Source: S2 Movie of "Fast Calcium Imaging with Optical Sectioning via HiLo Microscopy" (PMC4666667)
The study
The authors build a HiLo microscope, which computes each optical section from one laser-speckle image and one uniformly illuminated image, and test it for calcium imaging in the spinal cord of living zebrafish embryos.

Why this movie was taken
It compares two imaging modes on the same recording. The embryo (26-30 somite stage, mounted on its side, paralysed with α-bungarotoxin, no stimulus described) expresses the calcium sensor GCaMP5G in motor neurons (Gal4 line s1020t driving UAS:GCaMP5G); the sensor gets brighter when calcium rises. Upper panel: HiLo. Lower panel: wide field with uniform illumination, from the same raw images used to compute HiLo. Both use a black-red-yellow colour scale for fluorescence; its calibration is not given. Recorded and displayed at 25 frames per second; the printed clock runs from 40.3 to 43.5 s. Scale bar 5 µm. Cell bodies and axons are in the recorded region, but are not labelled in the frames.

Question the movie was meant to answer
How do the motor neurons and any changes in their calcium signal over time appear in each imaging mode?

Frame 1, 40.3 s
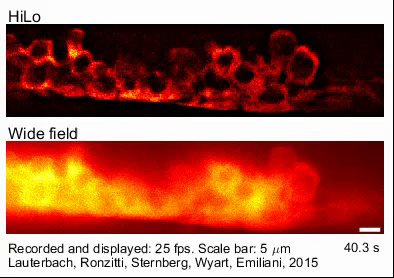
These are motor neurons in the spinal cord of a living zebrafish embryo, packed together and carrying GCaMP5G in their cytoplasm. In HiLo, somata roughly 6-9 µm across appear as rings around dark centres, as expected if the sensor is largely excluded from a nucleus that leaves only a thin shell of cytoplasm. The signal along one sharp border of the cluster, and the faint strands running beyond the last large somata, are probably neurites, including axons.

At about this age, other work shows that motor neurons and interneurons on each side of the cord form an electrically coupled network. It generates spontaneous, periodic depolarisations that alternate between left and right and drive coiling. Depolarisation opens voltage-gated calcium channels, and GCaMP brightens. α-Bungarotoxin blocks the muscle's acetylcholine receptors, so the embryo stays still while the central rhythm can continue. The recording can therefore test whether such activity appears, and whether it can be assigned to individual cells.

For now, the somata are dim to moderate in HiLo and differ from one another, which could reflect sensor expression as much as calcium. One frame cannot establish that they are at rest. In wide field, fluorescence from neurons above and below the focal plane fills the nuclei and merges neighbours, so its brightest patches cannot be read as the most active cells.

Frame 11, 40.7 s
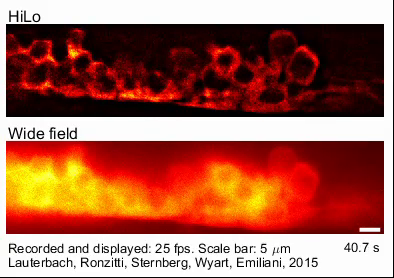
The motor neurons show no calcium transient over these 0.4 s. In HiLo each soma keeps its ring and its brightness relative to its neighbours, with only grainy frame-to-frame flicker, and the probable neurites along the cluster's edge and beyond its end hold steady too. Wide field shows no clear rise or fall either.

GCaMP5G typically brightens within a few hundred milliseconds of a burst and fades over several hundred milliseconds or longer. A strong burst early in this window should therefore have begun to show, and a large one just before it should still be fading. The cells are probably between spontaneous depolarisations, although single spikes or small calcium entries could be lost in the noise.

This steadiness favours sensor expression, resting calcium or position in the optical section as the source of the differences between cells. It also gives a provisional baseline. The somata stay in place, as expected under paralysis, so a later brightening could be compared cell by cell.

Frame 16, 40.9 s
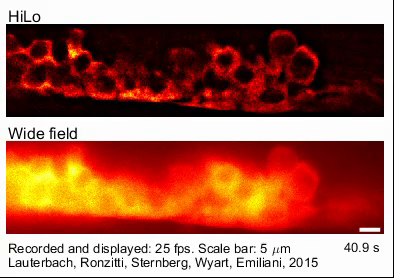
The motor neurons leave the quiet state: calcium is starting to rise in one cell and, a little faster, in a nearby neurite. The cell is the large end soma farthest from the cluster's sharp border. In HiLo its cytoplasmic rim and the tapering patch beneath it begin to brighten at about 40.75 s, and by 40.9 s the rim is about a fifth above its starting level on the display scale; the same soma rises slightly in wide field. The step from one frame to the next is small, but the climb continues in every frame and the ring does not shift, so flicker or a focus change is unlikely.

The neurite is a short segment about 2 µm across beneath the adjoining end soma, where the faint strands leave the cluster. It starts within a frame or two of the soma and already shines about 1.8 times as brightly as at the start. A thin process has much membrane for little cytoplasm, so the same calcium entry per membrane area would raise its calcium faster. Whether this segment belongs to the brightening soma or to another neuron cannot be seen.

The cause is probably depolarisation opening voltage-gated channels. The adjoining end soma and the thick-ringed mid-cluster soma stay at their earlier level.

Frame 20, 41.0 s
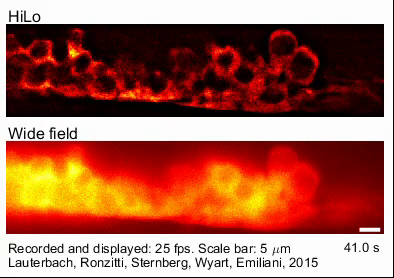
Calcium keeps climbing in the end soma farthest from the sharp border. In HiLo its rim is about 1.5 times its starting level by 41.0 s, the tapering patch beneath it rises equally, and wide field shows the same soma and its base brightening. Each frame adds a similar amount, with no single jump, which suits calcium still entering through repeated spikes or a sustained depolarisation while GCaMP5G follows.

A thin line along the cluster's sharp border now brightens faintly with it, running from below the patch back past the thick-ringed soma. It is probably this cell's axon, although the stretch joining it to the soma is out of the optical section or too dim to see. The short neurite segment at the foot of the outgoing strands is still the brightest responder, at about twice its starting level, but is already slowing.

The adjoining end soma and the thick-ringed soma show no rise in HiLo, so the response is not shared by every neighbour in this plane.

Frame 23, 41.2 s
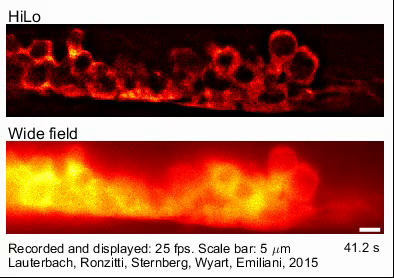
The end soma farthest from the sharp border is in the middle of a clear calcium rise. In HiLo its rim reaches about 1.8 times its starting level by 41.2 s, the tapering patch follows, and wide field shows the cell body and its base brightening steadily. The probable axon along the sharp border gains too, to roughly a quarter above its start.

The short neurite segment at the foot of the strands has levelled off at a little over twice its starting level, while the soma is still climbing. The difference may be one of geometry, because a thin process fills and clears quickly. It could also belong to another neuron that fired slightly earlier. One fine strand leading away from the cluster brightens faintly with this segment, so the segment is probably part of a longer process.

Wide field also gains a few per cent over a blurred area on the far side of the thick-ringed soma, about 25 µm from the active cell. This is probably a second active neuron outside the focal plane. The adjoining end soma and the thick-ringed soma themselves stay steady in HiLo.

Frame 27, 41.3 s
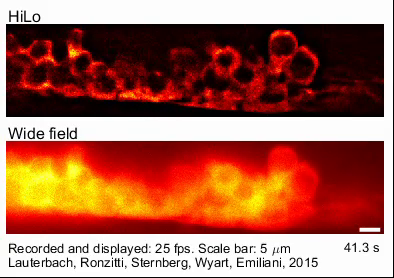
The large outermost end soma, farthest from the cluster's sharp border, is loading calcium at a nearly constant rate. In HiLo its rim more than doubles its starting level by 41.3 s and the tapering patch nearly doubles; wide field shows the same cell body and base clearly brighter. The ring keeps its size and place, so focus cannot explain it. A steady climb over more than half a second points to calcium entering throughout, probably through voltage-gated channels during repeated spikes or a prolonged depolarisation.

The probable axon along the sharp border is now almost one and a half times its starting level, and a short spur leads from it to the border about halfway along. Motor axons leave the cord ventrally, so the spur may be where this one exits, but a branch would look the same.

The short neurite segment at the strands holds its high level. In HiLo the adjoining end soma and the thick-ringed soma remain within their flicker, while the blurred area beyond the thick-ringed soma keeps brightening slightly in wide field. Activity is therefore selective, though probably not limited to this one neuron.

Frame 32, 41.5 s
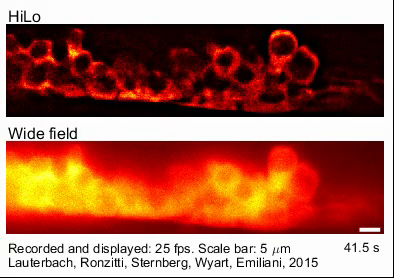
The large outermost end soma is still accumulating calcium, and its probable axon has become the fullest it has been. In HiLo the cytoplasmic rim reaches about 2.7 times its starting level by 41.5 s, along with the tapering patch beneath it, which leads toward the axon and is probably the cell's base. Wide field shows the same soma, and especially its base, brightening plainly. The axon along the sharp border is about one and a half times its starting level but has stopped rising quickly.

The climb has now lasted about 0.8 s without an obvious jump. A single spike would be expected to bring GCaMP5G near its peak sooner, so calcium is probably still entering, through repeated spikes or a sustained depolarisation.

The short neurite segment at the foot of the strands has begun to fall while the soma climbs. The adjoining end soma and the thick-ringed soma show no clear rise. The blurred wide-field area beyond the thick-ringed soma is a few per cent above its start, so a probable second cell, out of focus, is active at the same time. This fits a shared drive reaching selected neurons, without demonstrating coupling.

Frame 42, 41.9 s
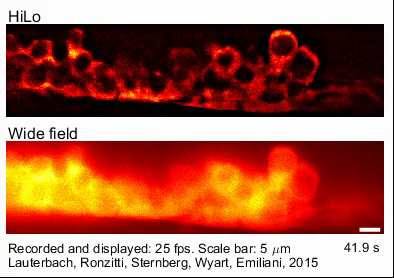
The large outermost end soma reaches its calcium peak and turns over without a lasting plateau. In HiLo its cytoplasmic rim climbs until about 41.7 s, to nearly three times its starting level, strongest on the side facing away from the cluster. It then declines, and by 41.9 s has lost about a tenth of the rise. The tapering patch peaks slightly earlier and has lost nearly a fifth, and wide field shows the same soma turning from gain to loss.

The switch from steady climb to steady fall takes only about 0.2 s, which suggests that firing or sustained depolarisation stopped around then, leaving pumps and exchangers to clear the calcium.

The thin processes recover first. The probable axon along the sharp border peaked at about 41.5 s and is down to about half its rise, and the short neurite segment by the strands is down to about a third. More membrane per volume would let them clear calcium faster; since they carry the same sensor, GCaMP5G's release of calcium alone cannot explain how much longer the soma stays bright.

The adjoining end soma and the thick-ringed soma stay within their flicker.

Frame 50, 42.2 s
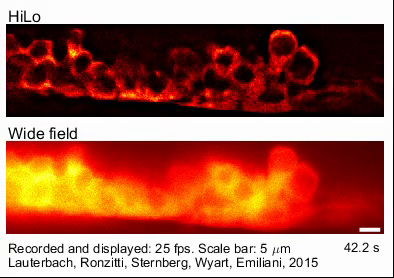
The large outermost end soma is clearly recovering from its calcium rise. In HiLo its cytoplasmic rim falls smoothly, keeping nearly three quarters of its peak rise at 42.2 s, and the tapering patch beneath it keeps about 60%. The side facing away from the cluster remains the strongest part. Wide field shows the same soma and base dimming at the same pace, and the ring keeps its outline, so a fall in calcium is more likely than a loss of focus.

The probable cause is that firing or sustained depolarisation has ended, letting pumps and exchangers clear calcium faster than it enters. The probable axon is already down to about 30% of its rise and the short neurite segment at the strands to about 15%. Recovery therefore runs from thin processes through the base to the soma, as expected if the ratio of membrane to cytoplasm sets the clearance rate.

The adjoining end soma and the thick-ringed soma show no sustained rise. The blurred area beyond the thick-ringed soma also fades in wide field, in step with the axon.

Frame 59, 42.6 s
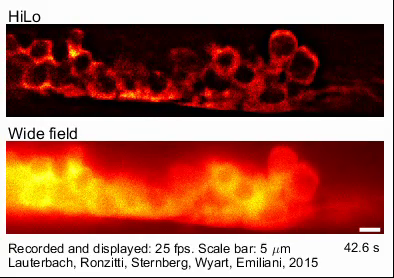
The large outermost end soma continues to recover from its calcium rise. In HiLo its cytoplasmic rim keeps only about half of its peak rise at 42.6 s, and the tapering patch beneath it about 40%, while the rim facing away from the cluster remains its strongest part. Wide field shows the same soma dimming in parallel, with no renewed climb.

The smooth fall suits pumps and exchangers clearing calcium after firing or sustained depolarisation ended, with GCaMP5G's calcium release adding some lag. The patch fades faster than the rim and more slowly than the probable axon, which has nearly returned to its starting level. That gradient fits the patch being this cell's base, between soma and axon, but does not prove it.

The thick-ringed soma and the adjoining end soma show no comparable sustained fall, so general bleaching is an unlikely explanation. Neither shows a delayed rise, and the short neurite segment at the strands is back near its starting level.

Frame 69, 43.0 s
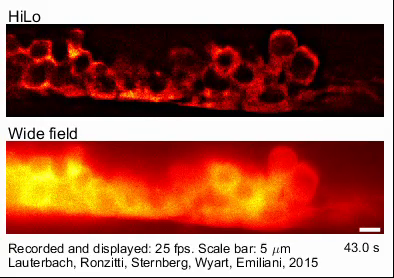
The large outermost end soma is still recovering and is not yet back at rest. In HiLo its cytoplasmic rim falls from about half to about 40% of its peak rise by 43.0 s, the tapering patch beneath it falls to about a quarter, and wide field shows the same soma dimming in step. There is no renewed climb, so a second bout of firing strong enough to reload the cell is unlikely here.

The absolute loss per frame is smaller than before because less excess calcium remains, as expected when pumps and exchangers clear a roughly constant fraction per unit time. The soma's decline since its peak is close to a single exponential of about 1.3 s, well slower than the probable axon's.

The probable axon and the short neurite segment are at or near their starting levels. The thick-ringed soma and the adjoining end soma show no sustained change, so any calcium rise following this cell's activity by a second or so would have to be too small to see in them.

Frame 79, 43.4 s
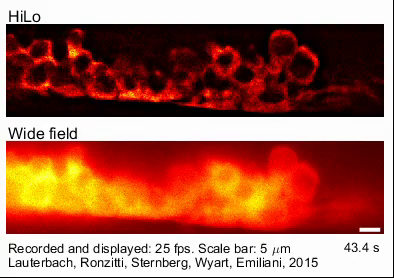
The large outermost end soma is still losing calcium, slowly. In HiLo its cytoplasmic rim falls from about 40% to about 30% of its peak rise by 43.4 s, the tapering patch beneath it settles near 20%, and wide field shows the same soma dimming slightly. Removal still exceeds entry, and the cell body has not recovered fully, although its probable axon has almost done so.

Over the recording, this cell passed through a rise of about one second, a brief rounded peak at 41.7 s and a fall that is still unfinished, without a visible second bout. The thick-ringed soma and the adjoining end soma never showed a matching transient. The probable axon, the short neurite segment at the strands and a blurred area beyond the thick-ringed soma did respond, so selected elements were active together. That is compatible with a shared network drive that reaches only some neurons, but without voltage recording it cannot show coupling. HiLo places the signal in the rim, base and thin processes, whereas wide field mainly shows the soma and base because this cell stands apart.

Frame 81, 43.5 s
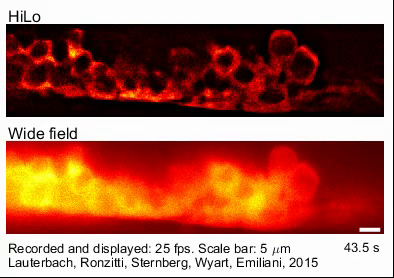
The motor neurons show no new calcium event in the last 0.1 s of the recording. In HiLo the rim of the large outermost end soma weakens marginally by 43.5 s, about as much as its slow decline predicts, while the thick-ringed and adjoining somata only flicker and wide field barely changes. The small loss is therefore probably continued clearance, although two frames are too few to be sure.

The outermost soma ends with its rim still about one and a half times its starting level, a little under 30% of its peak rise, so recovery is incomplete. No second rise begins, and neither neighbour follows. If this cell fires rhythmically, as spontaneously active motor neurons at this age do in other work, its next bout would lie beyond these 3.2 s, so one episode cannot establish a rhythm.

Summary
These spinal motor neurons report cytoplasmic calcium through GCaMP5G. Depolarisation probably opens voltage-gated channels, and pumps and exchangers then clear the calcium while the sensor lags. One neuron, the large end soma farthest from the cluster's sharp border, goes through a single large transient. It is quiet until about 40.7 s, climbs almost steadily for one second, peaks at 41.7 s with its cytoplasmic rim at nearly three times its starting level on the display scale, and then declines without a plateau. At 43.5 s it still holds a little under 30% of its peak rise. Such a slow rise suggests repeated spikes or a sustained depolarisation rather than one spike. A thin line along the sharp border, probably this cell's axon, brightens with it, peaks at about 41.5 s and recovers sooner. A short neurite segment where the strands leave the cluster rises fastest, levels off at about 41.2 s and is back by about 42.6 s. The adjoining end soma and the thick-ringed soma stay flat. A blurred area about 25 µm away brightens a few per cent in wide field, probably a second active cell out of focus. Other work describes an electrically coupled network at about this age that depolarises motor neurons on one side together [PMC4179717, PMC8492062]; one episode neither shows nor excludes it here.

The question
The movie answers this clearly for appearance and largely for timing. HiLo resolves motor neurons as cytoplasmic rings around dark, probably nuclear centres, and places the transient in one cell's rim, the patch beneath it and thin processes (compare 40.5, 41.2, 41.7 and 43.5 s). Wide field shows the same time course for the soma and its base, because this cell stands apart, but reduces the axon to a change of a few per cent. Within the crowded cluster, out-of-focus fluorescence fills the nuclei and merges neighbours, so a similar change would be hard to assign. HiLo is grainier. The colour scale is uncalibrated, so onset, peak and order are more secure than amplitudes, and weak responses in other cells could be missed.

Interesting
1. Recovery is ordered by thickness: the decline has a time constant of about 0.4-0.6 s in the thin processes, 1.0 s in the patch beneath the soma and 1.3 s in the rim. One sensor reports all of them, so slower calcium clearance in the bulkier soma is the likely cause (fairly likely; the processes may not all belong to this cell). Sparse labelling of one neuron would test it.

2. The segment by the strands and one fine strand rise before most of the soma's climb. They could be this cell's own thin process, or the axon of another neuron that fired slightly earlier, even one helping to drive it (open). Sparse labelling or photoactivating one cell would separate these.

3. The dark centre of the active soma brightens weakly and lags the rim by about a quarter of a second. Calcium reaching a little sensor in the nucleus would do this (plausible; the signal is very dim, and image processing or compression could contribute). A nuclear-targeted sensor would test it.

4. Some neurons respond while immediate neighbours stay flat. In the same study's 100-frame-per-second recording, three separated somata rise nearly together while cells between them hardly change, so selective but synchronous recruitment is plausible. Different motor neuron or interneuron subtypes, or weak coupling, could explain it (speculative). Subtype markers, paired voltage recording and gap-junction block would tell.

